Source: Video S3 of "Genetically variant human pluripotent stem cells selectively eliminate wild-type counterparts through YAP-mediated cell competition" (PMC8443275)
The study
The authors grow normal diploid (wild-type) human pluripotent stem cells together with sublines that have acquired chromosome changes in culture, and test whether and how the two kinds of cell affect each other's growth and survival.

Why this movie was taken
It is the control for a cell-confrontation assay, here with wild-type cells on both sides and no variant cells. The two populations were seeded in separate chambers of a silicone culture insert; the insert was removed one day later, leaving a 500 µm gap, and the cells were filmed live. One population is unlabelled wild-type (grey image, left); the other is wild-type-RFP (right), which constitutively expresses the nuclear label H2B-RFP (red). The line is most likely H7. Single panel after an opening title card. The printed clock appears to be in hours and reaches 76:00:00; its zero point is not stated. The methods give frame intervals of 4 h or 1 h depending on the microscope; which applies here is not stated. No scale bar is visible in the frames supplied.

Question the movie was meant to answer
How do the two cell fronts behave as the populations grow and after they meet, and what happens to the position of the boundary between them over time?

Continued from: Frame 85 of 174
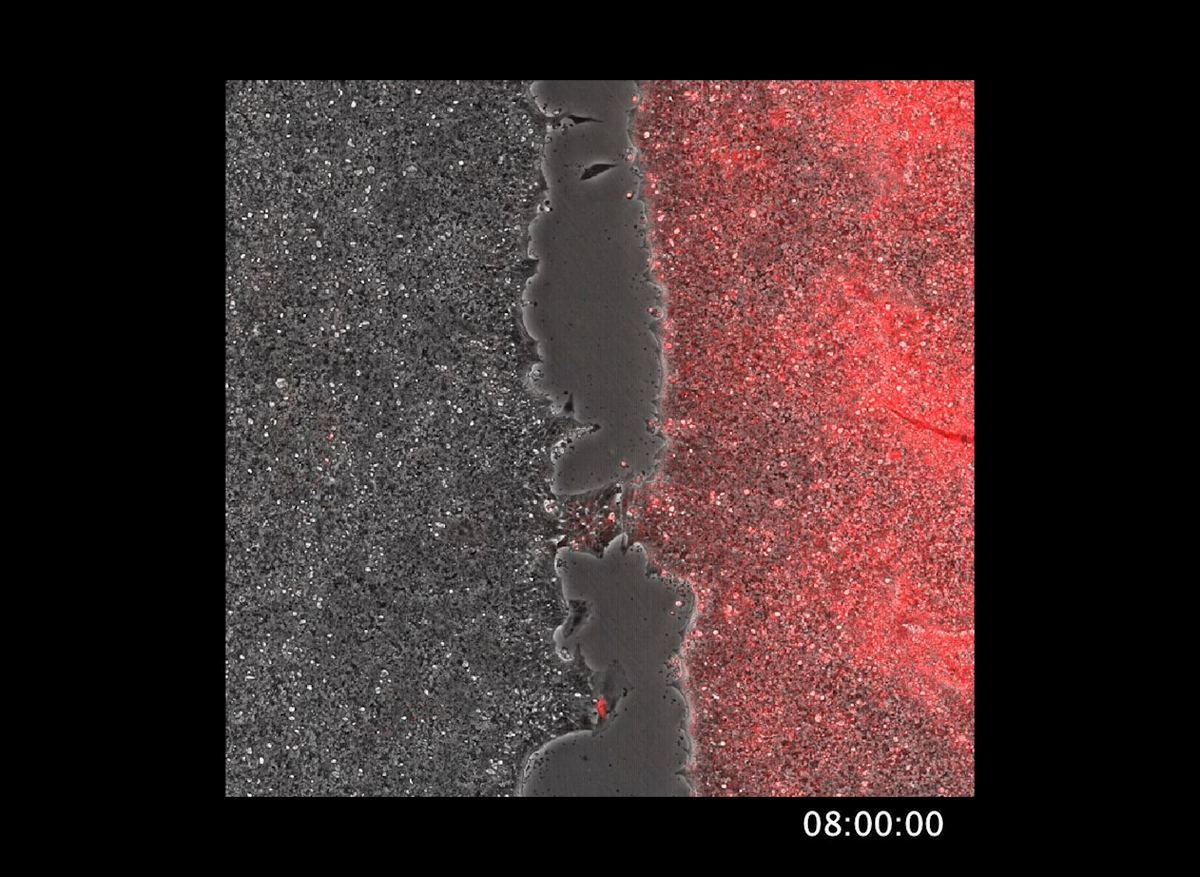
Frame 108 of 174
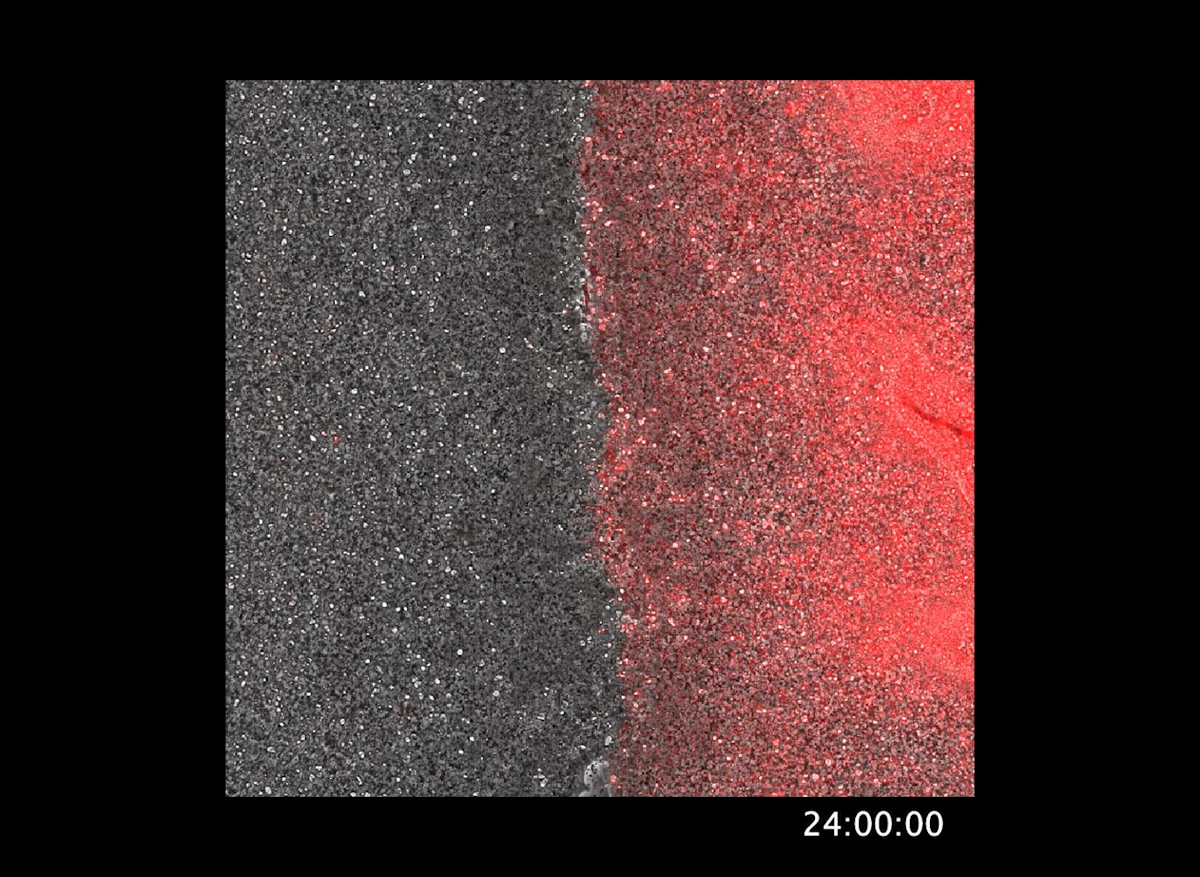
The two sheets have now closed the gap and meet along nearly its whole length by 24 h, with only a small pocket left at the bottom. The bare area shrinks at a nearly constant rate to 16 h, zipping from the bridge and the narrow top into shrinking islands, so crawling edge cells keep pulling into free matrix, with division probably adding cells in the layers behind. The meeting line lies within about a tenth of the gap's width of its midline, whether taken from 0 h or 8 h, and slightly to the unlabelled side, as expected for roughly equal fronts.

The labelled bridge joins the wild-type-RFP sheet, while its far margin is displaced back as unlabelled cells advance, flattening the salient. This is probably tension or local pushing smoothing the interface. The lone labelled cell lies stretched beside the wild-type-RFP front by 16 h, still linked to the unlabelled protrusion by a taut-looking strand, and by 20 h it is on that front at the edge of the view, after which it cannot be followed; crawling or pulling could have taken it there. Bright rounded cells line the recently closed upper contact and may be dividing, crowded or dying. This line is the baseline for any later shift.

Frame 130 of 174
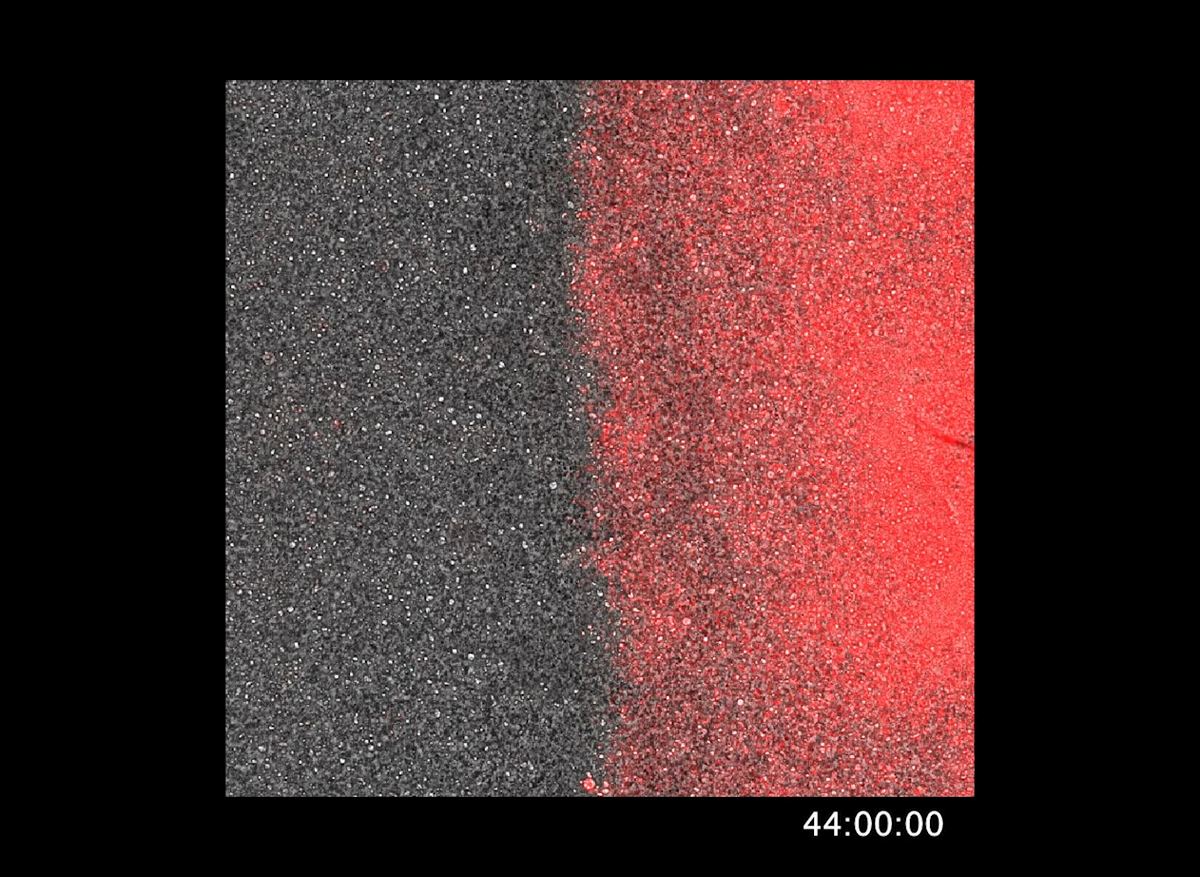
The two wild-type populations have finished sealing and now hold each other nearly in place. The last pocket of bare matrix closes between 28 and 32 h, and the phase-bright seam and rounded cells along the upper contact disappear. Larger phase-bright rounded cells also become about half as common across the unlabelled sheet by 32 h. Fewer rounded divisions, less loose dead material or a thicker layer could explain this.

With no free edge left, added cells must crowd, stack or be shed. H2B-RFP brightens in the interior and also in a rim just behind the contact line, which by 32 h is about a fifth brighter than the belt behind it. The rim follows the boundary and occupies matrix taken from the gap, while the dim belt lies close to where the labelled edge stood at 0 h, so the advanced cells have probably piled up where the fronts collided. Label build-up, illumination and display saturation prevent a cell count.

Over 20 h the boundary bows only a few cell widths toward the unlabelled side, in places, and its average shift is about 5% of the original gap or less. It also becomes ragged: the zone where labelled and unlabelled cells intermingle doubles in width, with small labelled groups poking into the unlabelled margin. Neighbour exchange and division at the interface could produce this without either side winning. The slight bias is worth tracking, but so far the fronts look close to balanced.

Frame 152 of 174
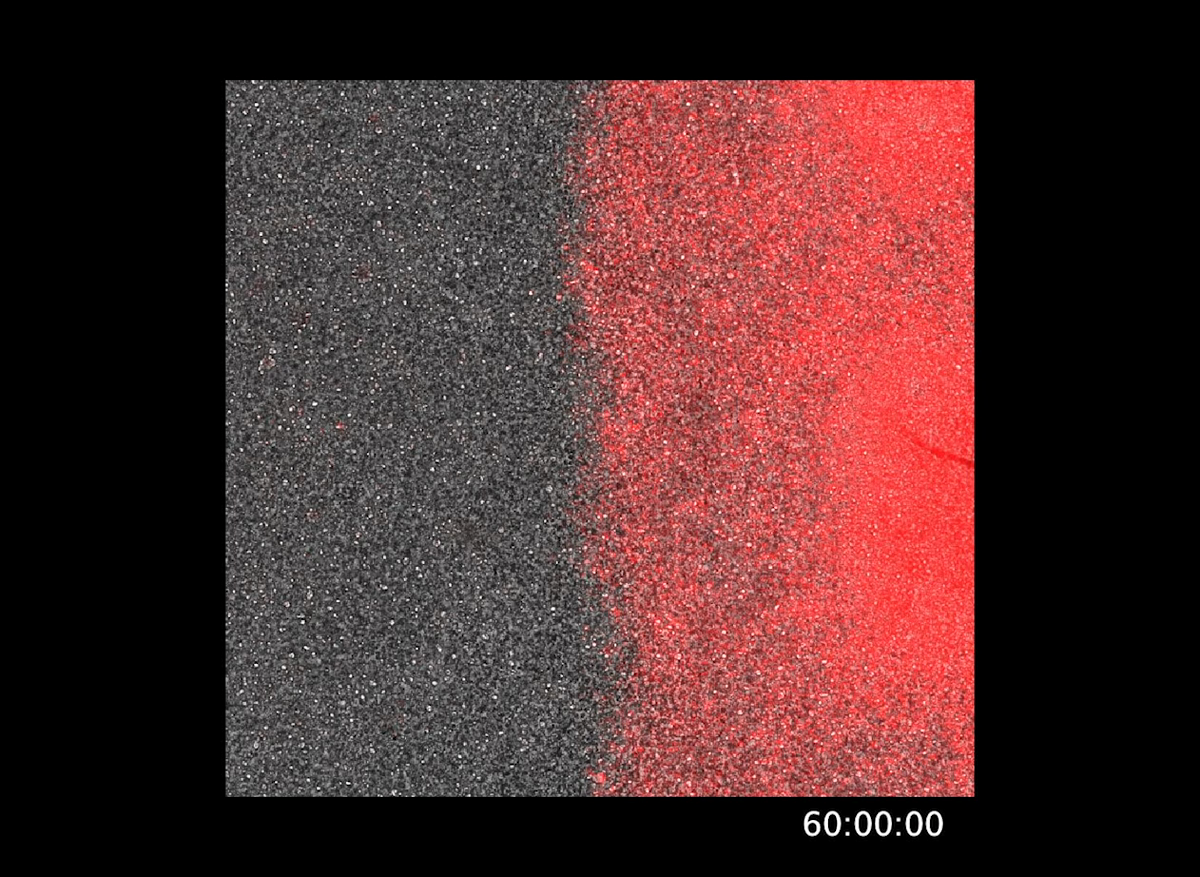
The two wild-type populations now hold each other in place: between 44 and 60 h the boundary keeps nearly the same wavy course. Small stretches shift by a few cell widths, backward at the upper end and slightly toward the unlabelled side in the middle, but averaged along its length the line moves by less than about 4% of the original gap. The earlier bias has therefore not become a steady advance, as expected if crowding pressure and cell loss are similar on both sides.

The sheets change more slowly too. The unlabelled layer, whose texture became finer before 44 h, alters little further. H2B-RFP fills in the dimmer belt behind its front, which brightens by about a third while the interior, partly limited by saturation, gains only a few percent. This is probably continued crowding evening out between the rim at the contact line and the old interior, though label build-up would look similar.

The edge stays ragged, but mixing is confined to a narrow margin that is widening only slowly. A persistent labelled spot deep in the unlabelled sheet forms no growing patch, which suggests debris or a non-expanding stray cell, and other faint specks there become more common.

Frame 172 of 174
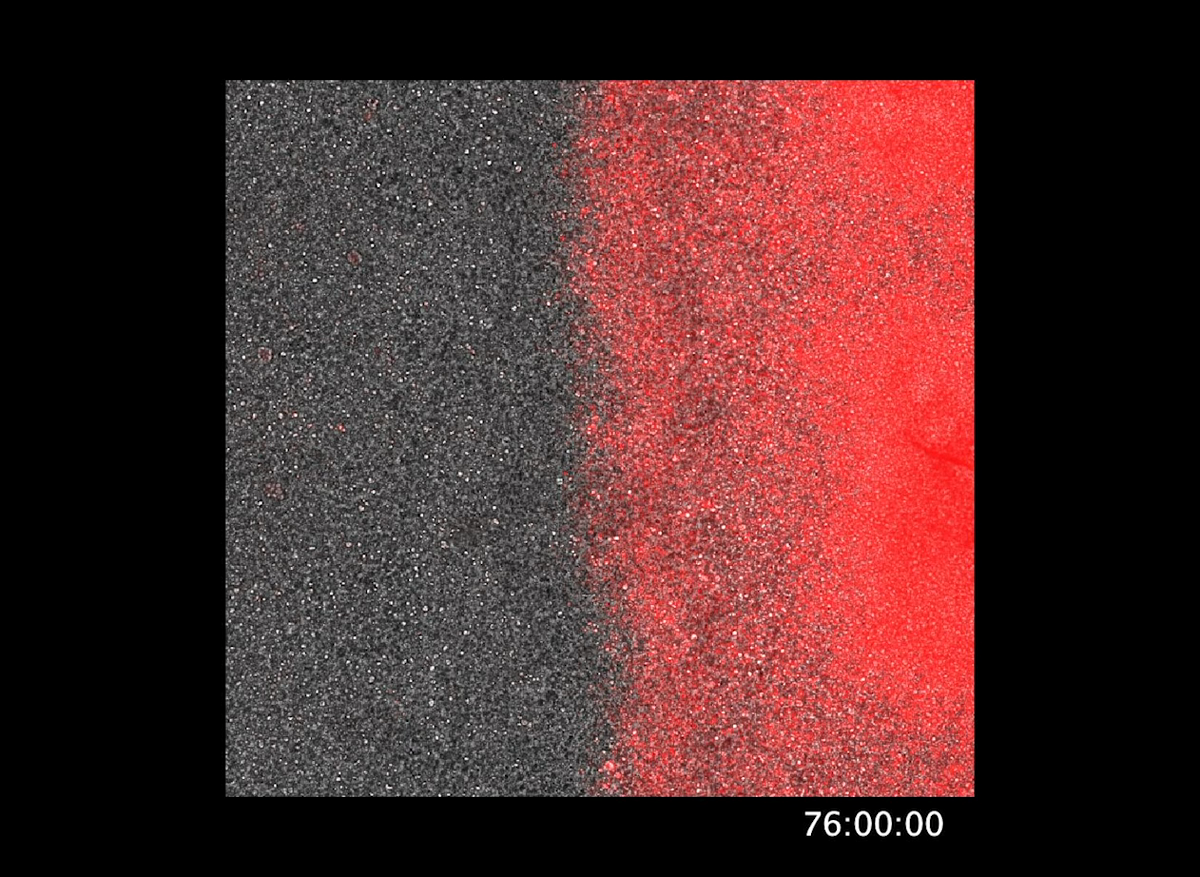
The two wild-type populations remain in a stalemate to the end: from 60 to 76 h the boundary keeps its wavy course, with only local shifts of a few cell widths. After about two days of near-complete contact, neither side has steadily displaced the other, as expected if growth pressure and cell loss are similar on both sides. In the companion recording of wild-type-RFP facing variant cells, the variant front keeps pushing the wild-type cells back at a nearly steady rate from 24 to 76 h, at least three times as far as any net shift here. H2B-RFP therefore gives no obvious competitive advantage or penalty here, although equal rates of death would look the same.

The labelled interior probably keeps crowding, since the zone of saturated H2B-RFP widens modestly, while a dimmer belt persists between it and the brighter rim at the contact line. The dark crease in this interior, present since the first image, becomes fainter and broader, perhaps as surrounding cells thicken over it.

Mixing stays within the ragged margin. Faint labelled signal among the unlabelled cells becomes more common and gathers in small rounded, ring-like clusters. At least one appears to have begun as a phase-bright clump without visible label, so these are more likely dying cells or autofluorescent debris than invading labelled cells; none has spread into a patch.

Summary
Cohesive stem-cell sheets fill free matrix by crawling at their edges while division probably adds cells throughout the layer; once no free edge remains, each sheet constrains the other. At 0 h, crowded wild-type and wild-type-RFP sheets faced an uneven strip of bare matrix. Both advanced at similar, nearly constant rates, and a stray cluster in the gap bridged them early. The fronts met along nearly their whole length by 24 h, close to the gap's midline, and the last pocket closed between 28 and 32 h.

From 24 to 44 h the mixed zone at the boundary doubled in width and the line bowed locally toward the unlabelled cells. From 44 to 76 h it fluctuated without a clear steady advance. Meanwhile the unlabelled sheet became finer-grained, mostly before 44 h, and its larger phase-bright rounded cells became scarcer. H2B-RFP brightened in the labelled interior and in a rim at the contact line, probably through crowding. If growth continued, lack of displacement suggests that pressure and cell loss were roughly balanced, but divisions and deaths could not be counted at 4 h intervals.

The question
The movie answers this clearly: both wild-type fronts spread, meet near mid-gap and then largely hold each other in place. Frames 75 and 82 show both fronts advancing, frame 108 shows the meeting line at 24 h, and frame 172 shows the boundary still close to it at 76 h. Averaged along its length, the boundary moves between about 1% and 12% of the original gap toward the unlabelled side, depending on whether the bulk step or the leading labelled cells are followed; the middle stretch moves most. In the companion movie with variant cells, the boundary moves steadily into the wild-type-RFP sheet over the same hours, at least three times as far by the same measures. The small bias here cannot be separated from unequal density, which displaces identical kidney epithelial sheets elsewhere (PMC9276766), or from a weak label effect; replicates with the label swapped could do so. Why the fronts balance is not shown.

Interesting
1. The wild-type boundary is sharp at 24 h, doubles in width by about 44 h and then broadens only slowly, whereas the boundary with variant cells stays nearly as sharp as at first. Like cells may exchange neighbours until crowding jams them, while unlike cells may stay apart. I am fairly sure of the widths, less of the cause. Sparse labelling, hourly tracking and E-cadherin or myosin perturbation could test it.

2. A brighter H2B-RFP rim forms behind the contact line, with a dimmer belt behind it near where the labelled edge stood at 0 h. Cells that crossed the gap may pile up on collision, so crowding may not simply spread out from the old interior. Confidence is moderate for the pattern and low for the cause, because illumination, label build-up and saturation could contribute. Flat-field-corrected stacks with nuclear counts would test this.

3. A lone labelled cell touching the unlabelled front reached the wild-type-RFP front by 16 h, and the labelled bridge flattened. Interface tension, pushing or the cell's own crawling could do this without competition. Confidence is moderate for the movement, low for the mechanism. Laser ablation of the bridge and myosin inhibition could separate these explanations.

